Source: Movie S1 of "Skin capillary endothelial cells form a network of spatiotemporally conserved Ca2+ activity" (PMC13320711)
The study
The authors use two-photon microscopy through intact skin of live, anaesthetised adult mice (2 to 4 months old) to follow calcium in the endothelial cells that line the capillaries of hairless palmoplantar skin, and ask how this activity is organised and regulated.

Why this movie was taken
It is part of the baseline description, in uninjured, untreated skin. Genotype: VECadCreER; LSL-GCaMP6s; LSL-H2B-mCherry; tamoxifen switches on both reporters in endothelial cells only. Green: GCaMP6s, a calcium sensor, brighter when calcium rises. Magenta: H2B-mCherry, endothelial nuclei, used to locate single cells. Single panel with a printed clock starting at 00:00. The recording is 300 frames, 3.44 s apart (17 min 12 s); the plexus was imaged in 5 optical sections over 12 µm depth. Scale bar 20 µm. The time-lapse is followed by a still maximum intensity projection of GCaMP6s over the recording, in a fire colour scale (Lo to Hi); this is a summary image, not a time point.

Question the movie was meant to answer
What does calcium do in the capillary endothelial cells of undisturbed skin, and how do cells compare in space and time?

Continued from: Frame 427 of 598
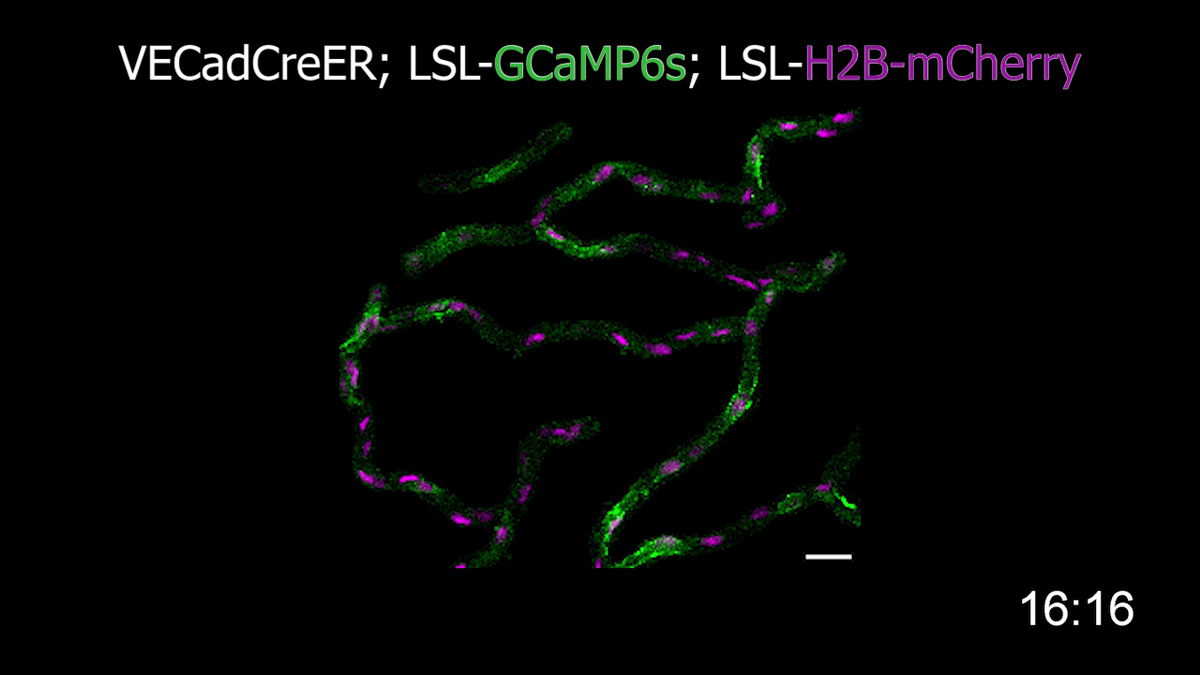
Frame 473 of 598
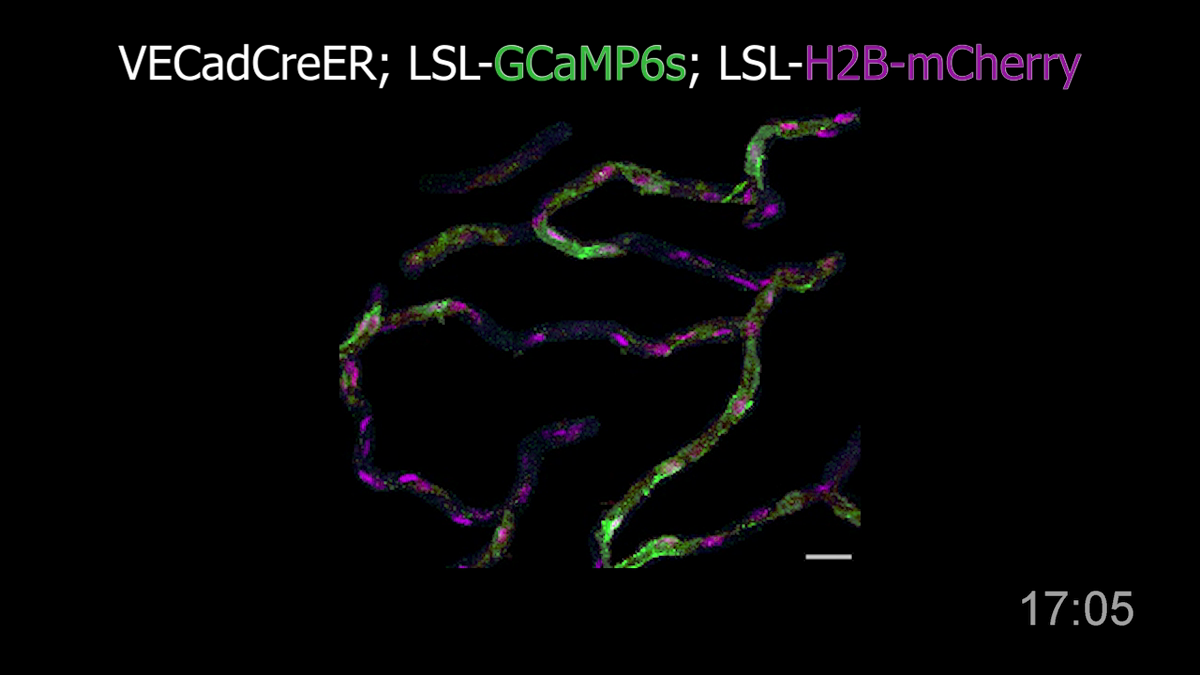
The active endothelial cells keep firing to the end of the recording, with no sign of a shared shutdown or plexus-wide wave. Fewer stretches are high in the last four minutes than in the first five, although some loss of reporter signal may contribute. At the lower end of the descending capillary, GCaMP6s peaks at 16:34 and drops by 16:51. The segment above then brightens at 16:58, and the lower end is bright again around its nucleus at 17:05. A repeat after about half a minute suits cycles of release or entry and re-uptake, or an order of firing along neighbouring cells.

Beside the lower-right branch point, one cell is near baseline at 16:20, bright from 16:27 to 16:34, down by 16:41, briefly raised again at 16:47 to 16:51, and at baseline by 17:01. The vessel wall at the branch is already bright at 16:13 to 16:16, stays so as its neighbour rises, and the two fall almost together by 16:41. Limited local spread, a shared trigger or offset independent firing could all explain this. The paired-nucleus stretch on the upper loop brightens once more at 17:05.

The clock then stops. The broader signal along the vessels in the current frame comes from blending into the summary projection, so it is not a synchronous calcium rise.

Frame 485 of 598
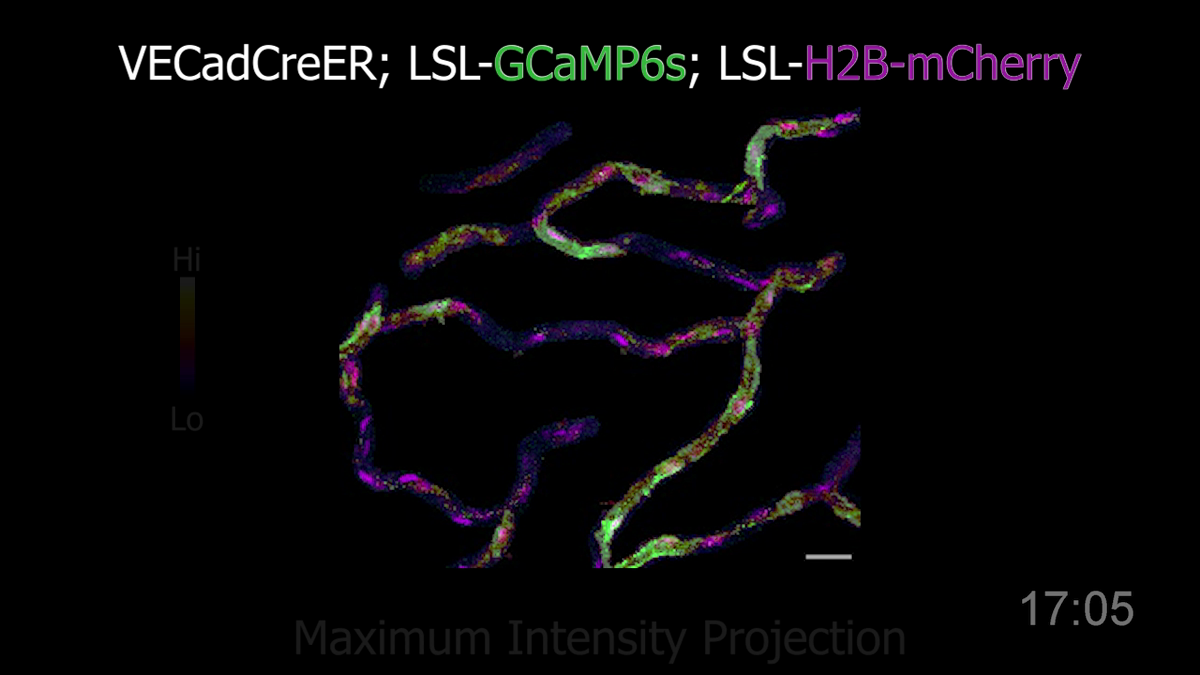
The endothelial cells do nothing new here: the clock holds at 17:05 while the last time point blends into the maximum projection, so the gradual brightening along the vessels is not a calcium rise.

The emerging summary records the highest GCaMP6s signal reached at each place. It already looks uneven: peaks are high along the descending capillary, the lower limb of the upper loop, the upper-right bend and the left corner, but low in the middle capillary's central cells and the stretch between the upper loop and the right branch point. This agrees with the live recording, where strong activity kept returning to some cells while neighbours in the same vessel stayed quiet, probably because cells differ in excitability or local stimulation.

A maximum cannot show how often a cell fired or whether neighbours fired together, and expression and depth also affect it. The last live colours still mixed in make finer comparison unsafe.

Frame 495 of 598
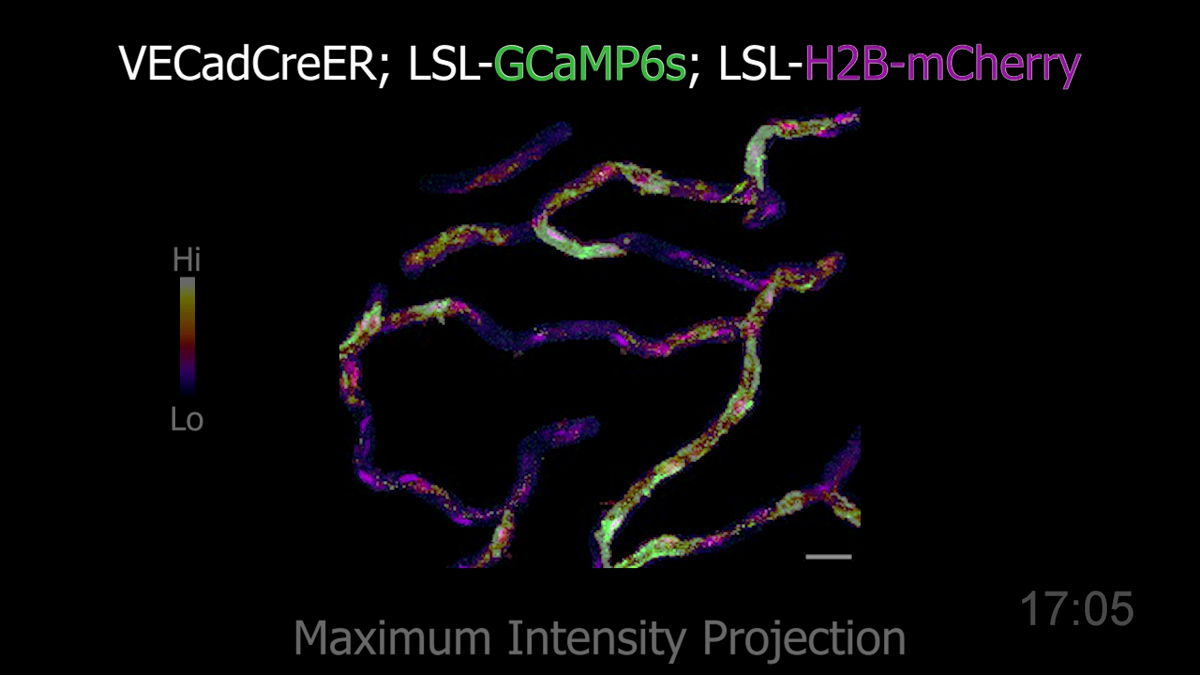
The endothelial cells show no new activity, because the clock still reads 17:05 and the recording is only fading further into its summary. As the GCaMP6s maximum becomes clearer, it separates two groups around the left vessel. High peaks sit at the corner and near the lower-left junction, in cells that fired repeatedly in the live recording. Weaker ones lie just below the corner and in a patch near the lower bend, matching cells that fired strongly only once. The stretches between them stay low, so rarely active and apparently silent cells lie beside frequent ones.

The short capillary segment left of the upper loop also reached intermediate levels. Its cells fired repeatedly in the recording, for example around 02:00, 07:50 and 15:00, which shows the limit of this map: one brief event is enough to mark a maximum, so it says nothing about how often a cell fired. Residual H2B-mCherry in the blend still makes signal over nuclei unreliable.

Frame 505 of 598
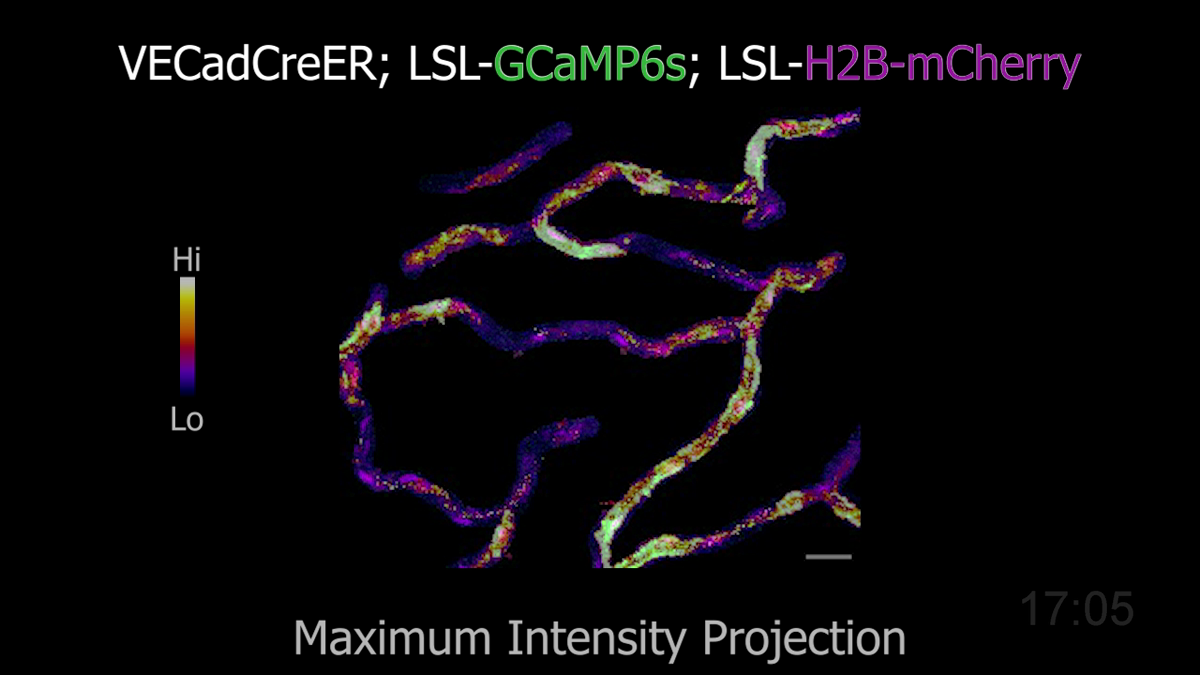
The endothelial cells show no new activity, since the live image, its clock stopped at 17:05, is still fading into the summary. The clearer GCaMP6s maximum adds information about borders. Peaks drop steeply from the lower limb of the upper loop to the stretch beyond it, and from the upper-right bend to the branch below. Over 17 minutes, then, strong rises on one side never produced an equally strong rise next door, which fits little passage of calcium or IP3 or less excitable neighbours, though differences in expression or depth could sharpen these steps.

The descending capillary looks almost uniformly high, yet its segments peaked at different times in the live recording. Its continuous appearance therefore reflects many separate events added together, not cells firing as one unit. Nearly half of the blend is still the last live image, so small differences are unsafe to read.

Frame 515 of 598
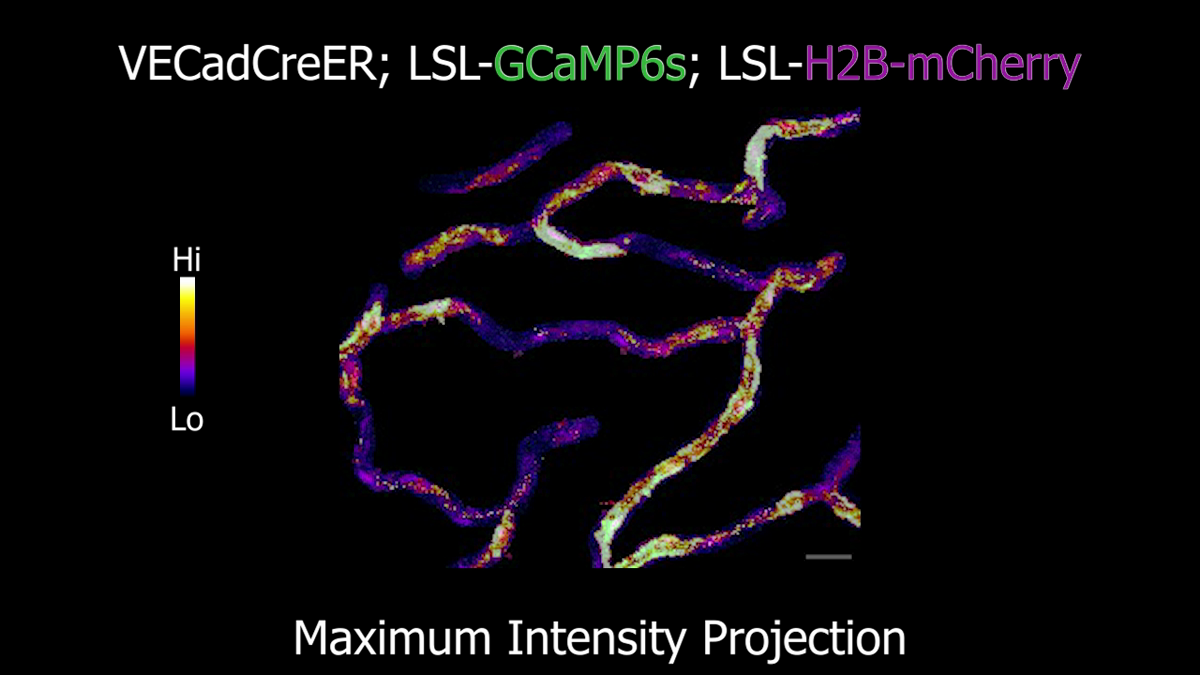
The endothelial cells show no new activity; the clock has now gone and the summary dominates, with about a third of the last live image still mixed in. The GCaMP6s maximum shows that low-peak cells can sit together. The centre of the middle capillary stays low for roughly 60 to 70 µm, probably more than one cell length, while both its ends reached higher levels. The capillary at the lower edge is similar, with high peaks toward its two branch points and weaker ones between.

The low stretches are still faintly outlined, so their cells probably carry some sensor and lacked a large calcium rise in these 17 minutes, although weak expression could hide small ones. If cells differ in excitability, such grouping could reflect shared local flow or ligand supply, but one field cannot separate that from chance. Within high segments the peaks are patchy, which may reflect thin cytoplasm and pixel noise as much as local calcium release.

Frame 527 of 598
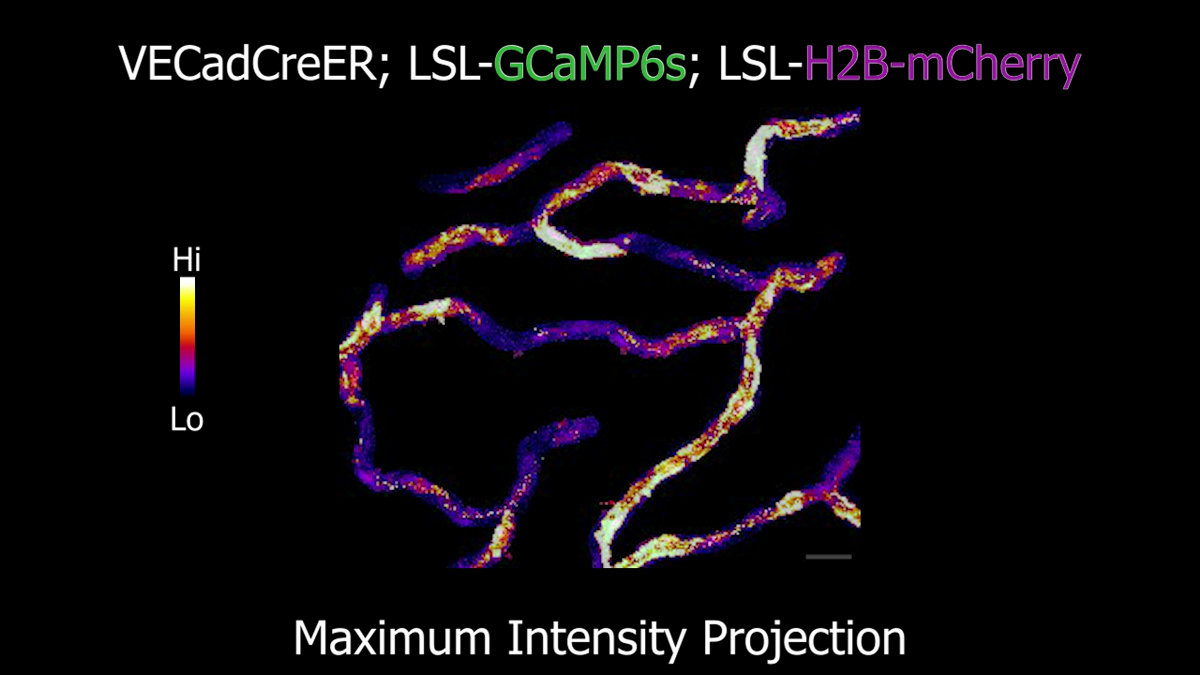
The endothelial cells show no new activity: only the mixture changes, as the last live image, about a quarter of the blend, gives way to the summary. The two most evenly high stretches are the upper-right bend and the lower limb of the upper loop. GCaMP6s reached near the top of the scale along almost their whole length, which fits the live recording, where calcium flooded the bend cell and at times filled the paired-nucleus stretch. Such rises probably engage release or entry throughout a cell rather than at one spot.

The descending capillary is more mottled although it was active more persistently, so frequent firing and a large peak need not go together. Display saturation may hide differences within the brightest cells, and sensor level also sets the peak, so ranking cells by calcium concentration from this map would be unsafe.

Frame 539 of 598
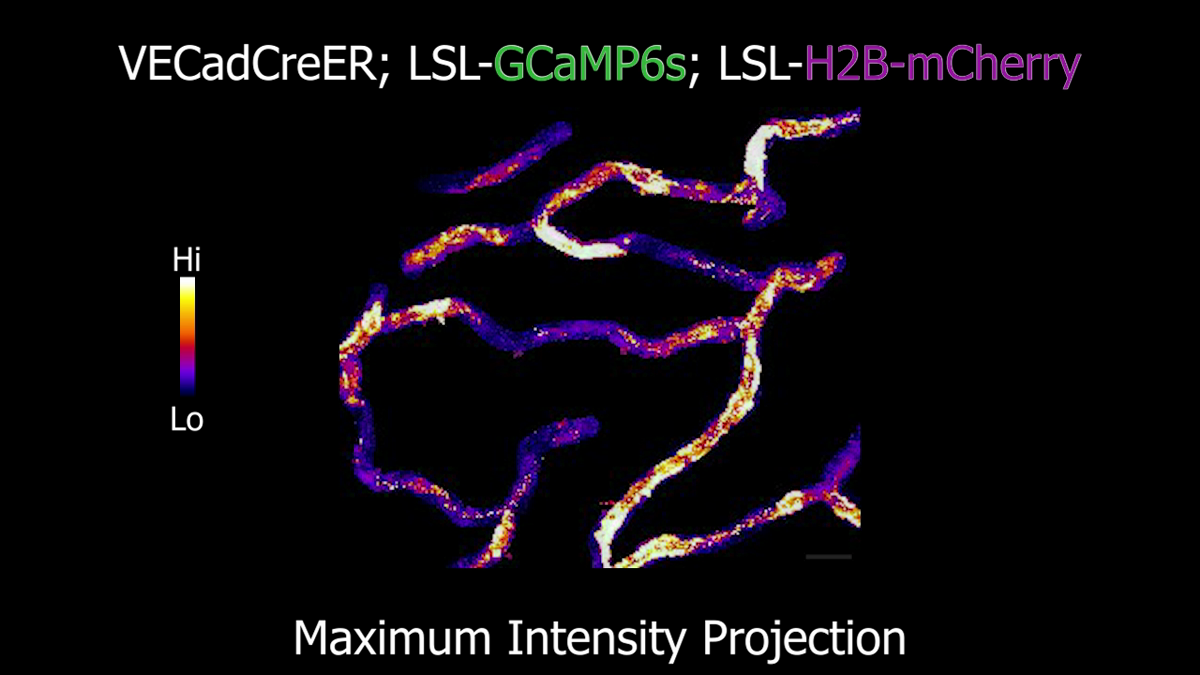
The endothelial cells show no new activity, and the summary now carries only a faint trace of the live image, so the pattern of GCaMP6s maxima can be read with little interference. On the right side, vessels meet at two junctions about 20 µm apart: the low-peak arm from the upper loop joins at the upper one, and the middle capillary, with intermediate peaks at that end, at the lower one. A short connecting segment with intermediate to high peaks lies between, and the descending capillary below reached high peaks. Cells around both junctions probably share much of the same tissue and blood-borne signals, so these unequal peaks are compatible with differences between the cells themselves. However, two successive junctions give flow more than one way to divide unequally, so local flow remains a strong alternative.

The low stretches also carry scattered, isolated bright points. These could be small, brief local calcium releases, but a maximum over 300 frames also keeps the noisiest value at each pixel, so I would not count them as firing.

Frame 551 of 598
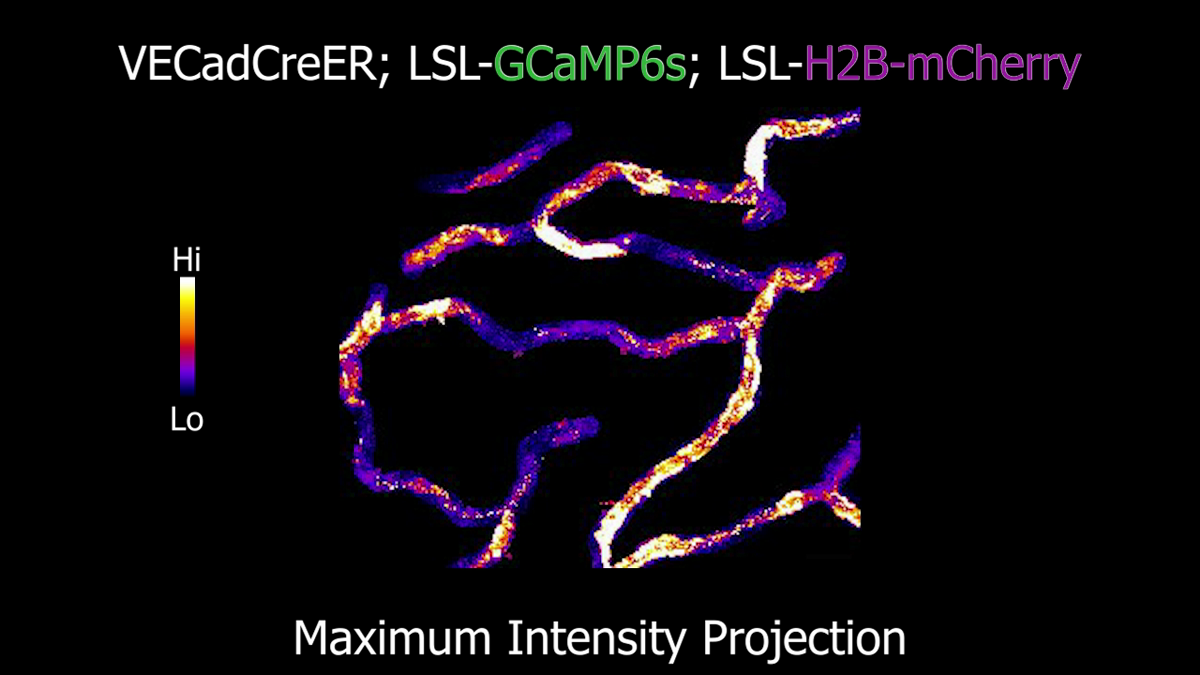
The endothelial cells show no new activity, because the summary is a still image and its pattern of GCaMP6s maxima does not change over this interval.

The lower limb of the upper loop adds one point about its two neighbours. Away from the bend, its high peaks give way abruptly to a low stretch, whereas around the left bend they meet an upper limb that reached intermediate to high levels. The upper-limb cells also fired in the live recording, and once rose shortly before the lower limb. The two ends could therefore differ in coupling, with some calcium or IP3 passing around the bend, or the upper-limb cells may simply be more excitable than those on the other side. A maximum discards timing, so it cannot choose between these; that would need repeated events in a consistent order across the bend.

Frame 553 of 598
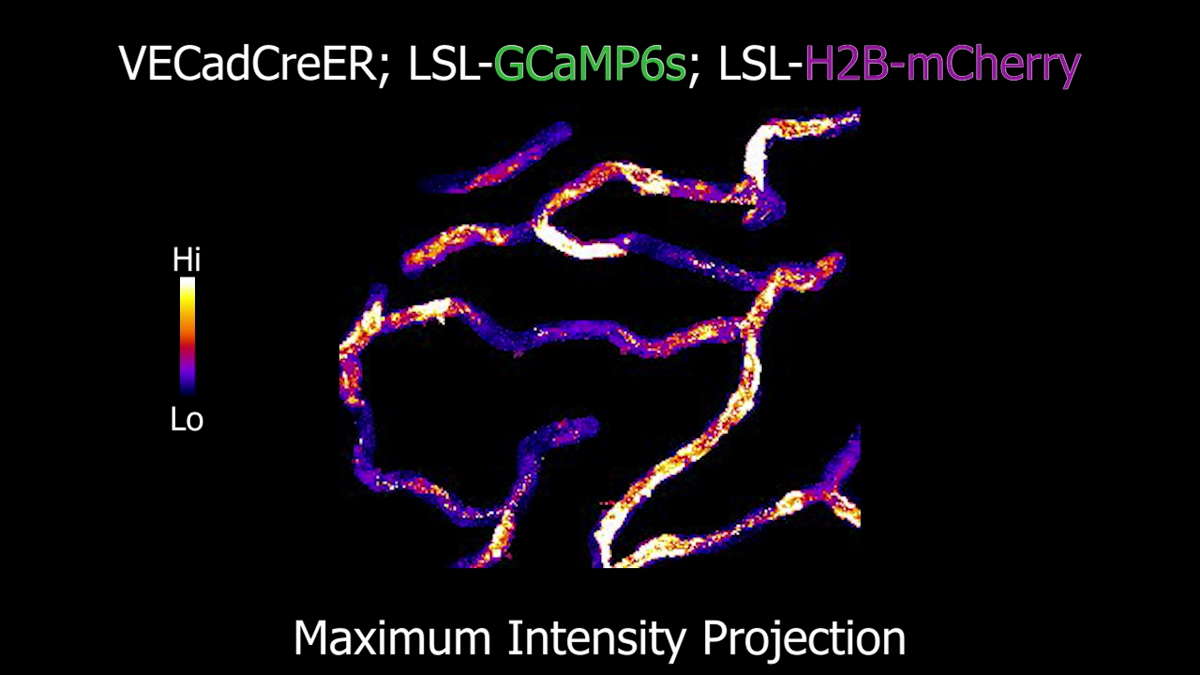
The endothelial cells show no new activity, because the summary is still and its GCaMP6s maxima are unchanged.

The short segment between the two right junctions adds a useful contrast. Its cells reached intermediate to high peaks, and in the recording they stayed raised for more than a minute around 04:28, yet the arm from the upper loop that joins them stayed low throughout. Being next to an active cell is therefore not enough to make a cell fire. In brain capillaries, IP3-driven calcium events have likewise been reported as restricted to single cells, which was considered unexpected given how well endothelial cells are coupled [PMC8861442]. Whether the low arm here differs in excitability, in coupling or in flow cannot be told from a maximum; measuring flow in each arm alongside calcium would help separate these explanations.

